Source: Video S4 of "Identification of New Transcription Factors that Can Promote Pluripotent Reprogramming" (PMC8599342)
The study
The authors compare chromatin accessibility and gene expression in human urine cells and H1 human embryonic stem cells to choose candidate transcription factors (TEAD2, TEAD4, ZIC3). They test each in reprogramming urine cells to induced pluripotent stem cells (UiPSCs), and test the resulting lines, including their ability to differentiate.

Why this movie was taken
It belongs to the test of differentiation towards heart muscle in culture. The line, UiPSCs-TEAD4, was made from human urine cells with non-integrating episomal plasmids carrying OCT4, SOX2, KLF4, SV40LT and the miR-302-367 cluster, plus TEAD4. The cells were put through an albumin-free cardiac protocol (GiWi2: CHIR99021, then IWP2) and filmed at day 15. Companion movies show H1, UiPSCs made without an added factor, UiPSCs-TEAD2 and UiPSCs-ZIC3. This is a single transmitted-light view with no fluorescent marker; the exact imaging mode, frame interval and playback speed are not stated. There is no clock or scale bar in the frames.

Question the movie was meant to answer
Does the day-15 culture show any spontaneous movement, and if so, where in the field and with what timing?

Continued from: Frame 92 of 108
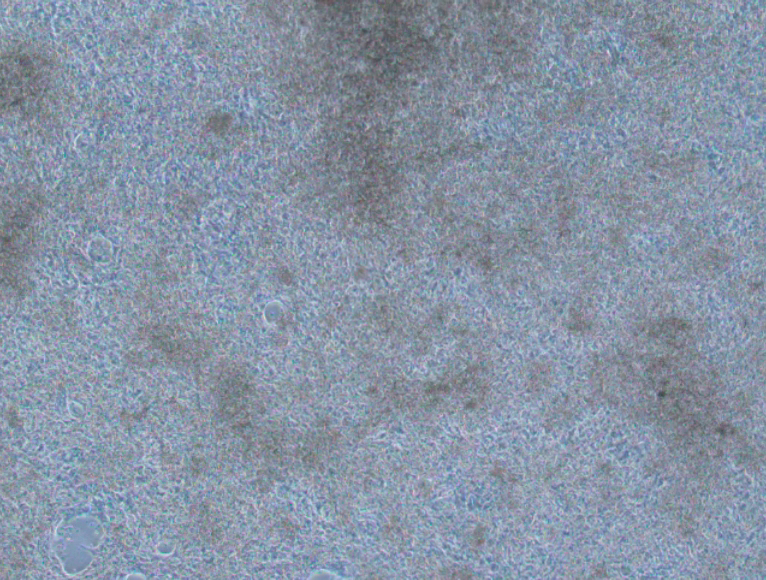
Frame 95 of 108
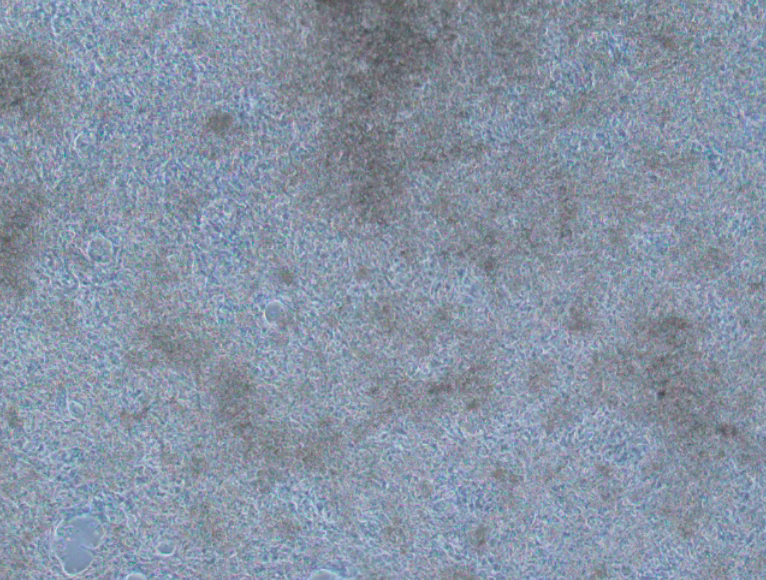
The contraction is growing steadily and reaching across the centre, as in the first cycle. The small dense patches below the broad ridge are carried away from the gap side, to almost 1% of the field width from rest, and keep moving through the interval. The far shortening zone loses about 4% of its area. In the ridge opposite the gap the dark spot has reached its limit and is starting back, while the broad ridge is stretched between the moving tissue and the still gap side. The gap rim stays nearly fixed.

If cardiomyocytes are responsible, the far group is probably close to full shortening, with calcium high, and the centre is being dragged or has begun to shorten less strongly. Each frame closely matches one 59 frames earlier in both direction and extent. That repeat is difficult to explain by settling or disturbance, and it suggests that the same cells lead and the same tissue follows. It does not distinguish electrical spread from mechanical tugging.

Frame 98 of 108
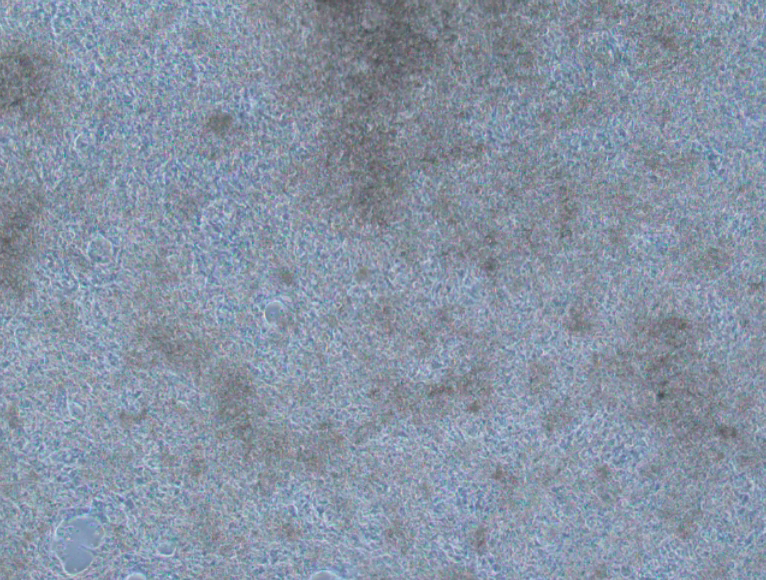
The contraction is nearing its greatest extent, and shortening has spread into the lower sheet. The far zone still holds about 4% less area than at rest, and the patches below the broad ridge edge a little further from the gap side. Tissue in the lower sheet on the far side has gone from neutral to shortened, and a trace of shortening appears along the edge beyond the gap-side clearings. The curved ridge is drawn toward the lower margin and its surroundings are stretched, while the gap rim moves by less than a tenth of a percent of the field width. The ridge opposite the gap continues back toward rest.

If cardiomyocytes are responsible, later-activated groups are shortening while the first still holds tension. The order, far half and then lower sheet, is that of the first cycle. The early return of the far ridge can be explained by the lower sheet pulling it back, or by calcium falling first in cells near it; the movement does not separate these.

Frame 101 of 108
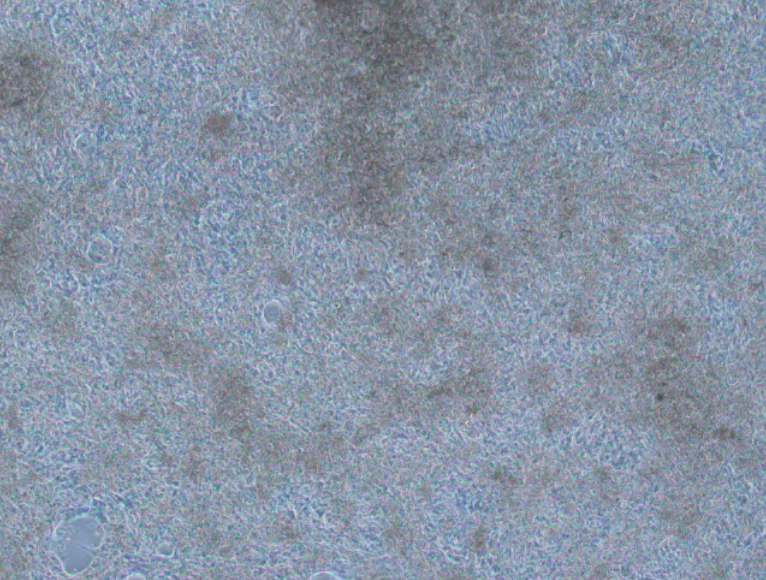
The contraction passes its peak and starts to change sides, as it did about ten frames after the first onset. The small dense patches below the broad ridge have begun to move back toward the gap side but remain well displaced, and the far zone starts to regain area. The compact spot beside the broad ridge has already crossed its resting position toward the gap side, the clearing near the curved ridge has just done so, and the tissue beyond the compact spot goes from stretched to slightly shortened. The ridge opposite the gap is nearly back at rest. The gap rim hardly moves, ruling out simple drift.

If cardiomyocytes are responsible, calcium is probably starting to fall in the far group while a later group on the gap side begins to shorten. Recoil explains the central patches, which are heading for rest. It does not by itself explain tissue that passes rest on the gap side, so delayed shortening there is more likely, with elastic overshoot possibly adding a little.

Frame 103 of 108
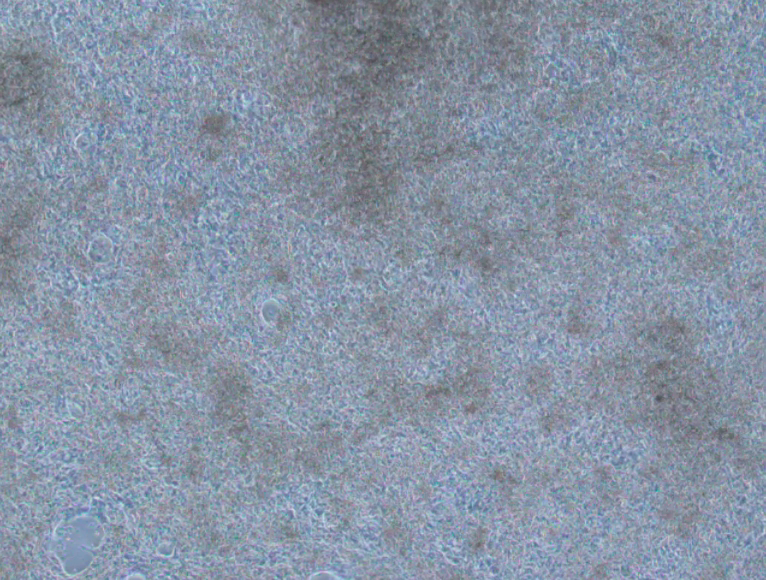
The far half is relaxing quickly and the gap-side half has taken over the contraction. The small dense patches below the broad ridge travel back toward the gap side and cover most of the remaining distance to rest, and the far zone has regained most of its area. On the gap side, tissue beyond the compact spot has lost about 2.5% of its area, and the compact spot and the clearing near the curved ridge are drawn toward it, past rest. The broad ridge swings from one side of its resting position to the other. The ridge opposite the gap shifts slightly past rest and the gap rim stays nearly fixed.

This repeats the change of sides seen 59 frames earlier. The broad ridge is carried by whichever half is shortening and stays stretched, so it is unlikely to be the centre of the pull. If cardiomyocytes are responsible, tension has passed from a group that is clearing its calcium to one that is still releasing it. Displacement beyond rest makes active shortening on the gap side more likely than release alone.

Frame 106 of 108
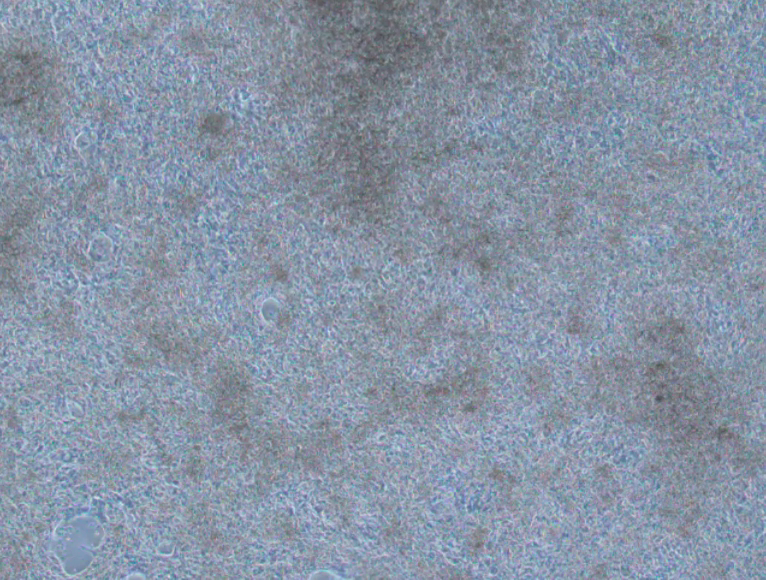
The gap-side contraction reaches its greatest extent while the far half arrives back at rest. Tissue beyond the compact spot has lost a little over 3% of its area, and the broad ridge is carried further toward it in steady steps. The clearing near the curved ridge moves the same way and slightly toward the compact spot. The small dense patches below the broad ridge settle into their resting positions, and the curved ridge gives up much of its pull toward the lower margin. The gap rim stays almost fixed.

If cardiomyocytes are responsible, the later group is probably holding peak tension while the far group and the lower sheet are already in diastole. The same state appeared 59 frames earlier, so the lag between the two halves repeats as well as the movement itself. A fixed conduction route, or a fixed difference in contraction speed between the groups, would explain this; an irregular disturbance would not.

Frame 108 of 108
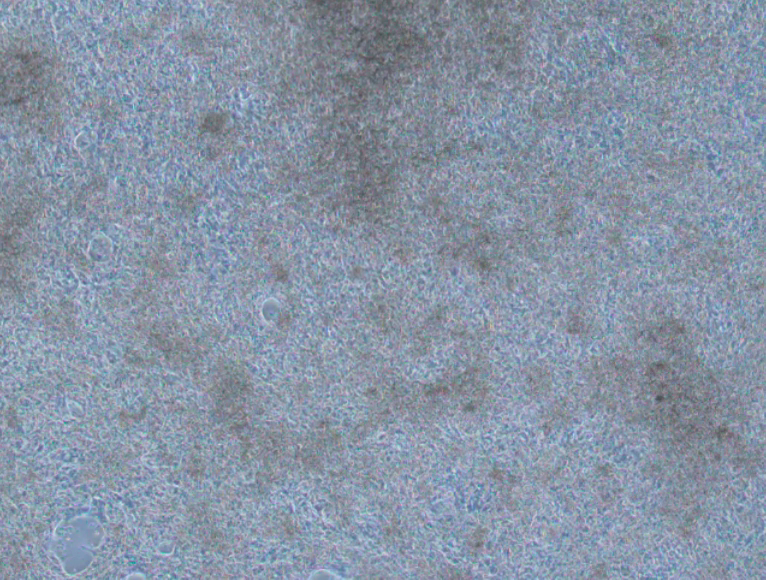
The gap-side half has just passed its peak and begins to ease as the movie ends. The tissue beyond the compact spot still holds most of its lost area, and the broad ridge remains drawn toward it. The small dense patch beside the clearing near the curved ridge has started back toward rest, and the curved ridge continues its return. The far half, including the patches below the broad ridge, is at rest, and the gap rim is nearly so. The final frame matches one 59 frames earlier, early in the first cycle's last recoil, so the second contraction is cut off before it finishes.

The culture therefore does show local spontaneous movement. Twice, 59 to 60 frames apart, shortening began in the half opposite the gap, spread through the lower sheet and ended on the gap side, with the broad ridge and centre stretched between. The first cycle lasted about thirty frames, returned fully to rest and was followed by nearly thirty quiet frames. Repeated contraction of coupled cardiomyocytes, dragging weaker or passive neighbours, is the most likely explanation. One interval cannot prove a rhythm, the unknown frame interval prevents a beat rate, and motion alone identifies neither the cell type nor any effect of TEAD4.

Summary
The day-15 UiPSCs-TEAD4 culture is a dense, mechanically connected sheet, multilayered in places, that contracts in a sweep lasting about 30 frames and then rests for nearly as long. It is still until frame 30. From frame 31 the half opposite the cell-free gap shortens, losing about 4% of its area by frame 37 and pulling the centre by about 1% of the field width. Shortening appears in the lower sheet from about frame 37, and overall displacement peaks near frame 40. From 41 the far half relaxes while tissue on the gap side of the broad ridge shortens, peaking at 47–48. Everything is back at rest by about frame 60–62. The same sequence restarts at frames 89–91 and is cut off at frame 108, as the gap-side half begins to ease.

If cardiomyocytes are responsible, depolarisation raises cytosolic calcium, sarcomeres shorten and coupled or passive neighbours are dragged; calcium removal and elastic tissue then restore length. Calcium, voltage and sarcomeres were not visible here.

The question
Yes, the culture moves without visible stimulation. The movement starts in the half opposite the gap (frames 31 and 89–91), passes through the lower sheet and ends on the gap side (41–58, again from 101). The gap rim moves by less than a tenth of a percent of the field width, so stage drift is excluded. Each frame of the second contraction matches one 59–60 frames earlier (95 with 36, 108 with 49). Full relaxation is seen only once. Timing in seconds and regularity remain unknown, because there is one interval and no clock. Beating cardiomyocytes are the likely source, but motion alone does not identify them. The companion cultures also move repeatedly, at intervals of roughly 8 to 40 frames, but without known frame intervals their rates cannot be compared and no effect of TEAD4 can be inferred.

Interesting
The two halves peak about ten frames apart, a sixth of the cycle, in the same order both times. Fairly sure of the order, unsure of the cause: slow conduction around or through the centre, weak coupling, or slower contraction in the second group. In other hiPSC-cardiomyocyte sheets contraction order need not follow electrical order (PMC7511828), and monolayers on rigid surfaces contract in several phases despite matching action potentials (PMC9299844). Voltage or calcium imaging of this field with motion tracking, and a soft substrate, would separate these.

The broad, dark ridge is stretched in both phases, first away from the gap side and then toward it. The thickest tissue is therefore probably weaker, non-contractile or overpowered by its neighbours rather than the source of the beat. Moderately sure; thickening out of the plane could hide some shortening. Staining the same field for cardiac troponin T and fibroblast markers would test it.

The tissue around the gap barely moves. It may be non-contractile, firmly anchored or uncoupled. Unsure; distance from the shortening areas could explain it. Connexin 43 staining and traction measurements would help.

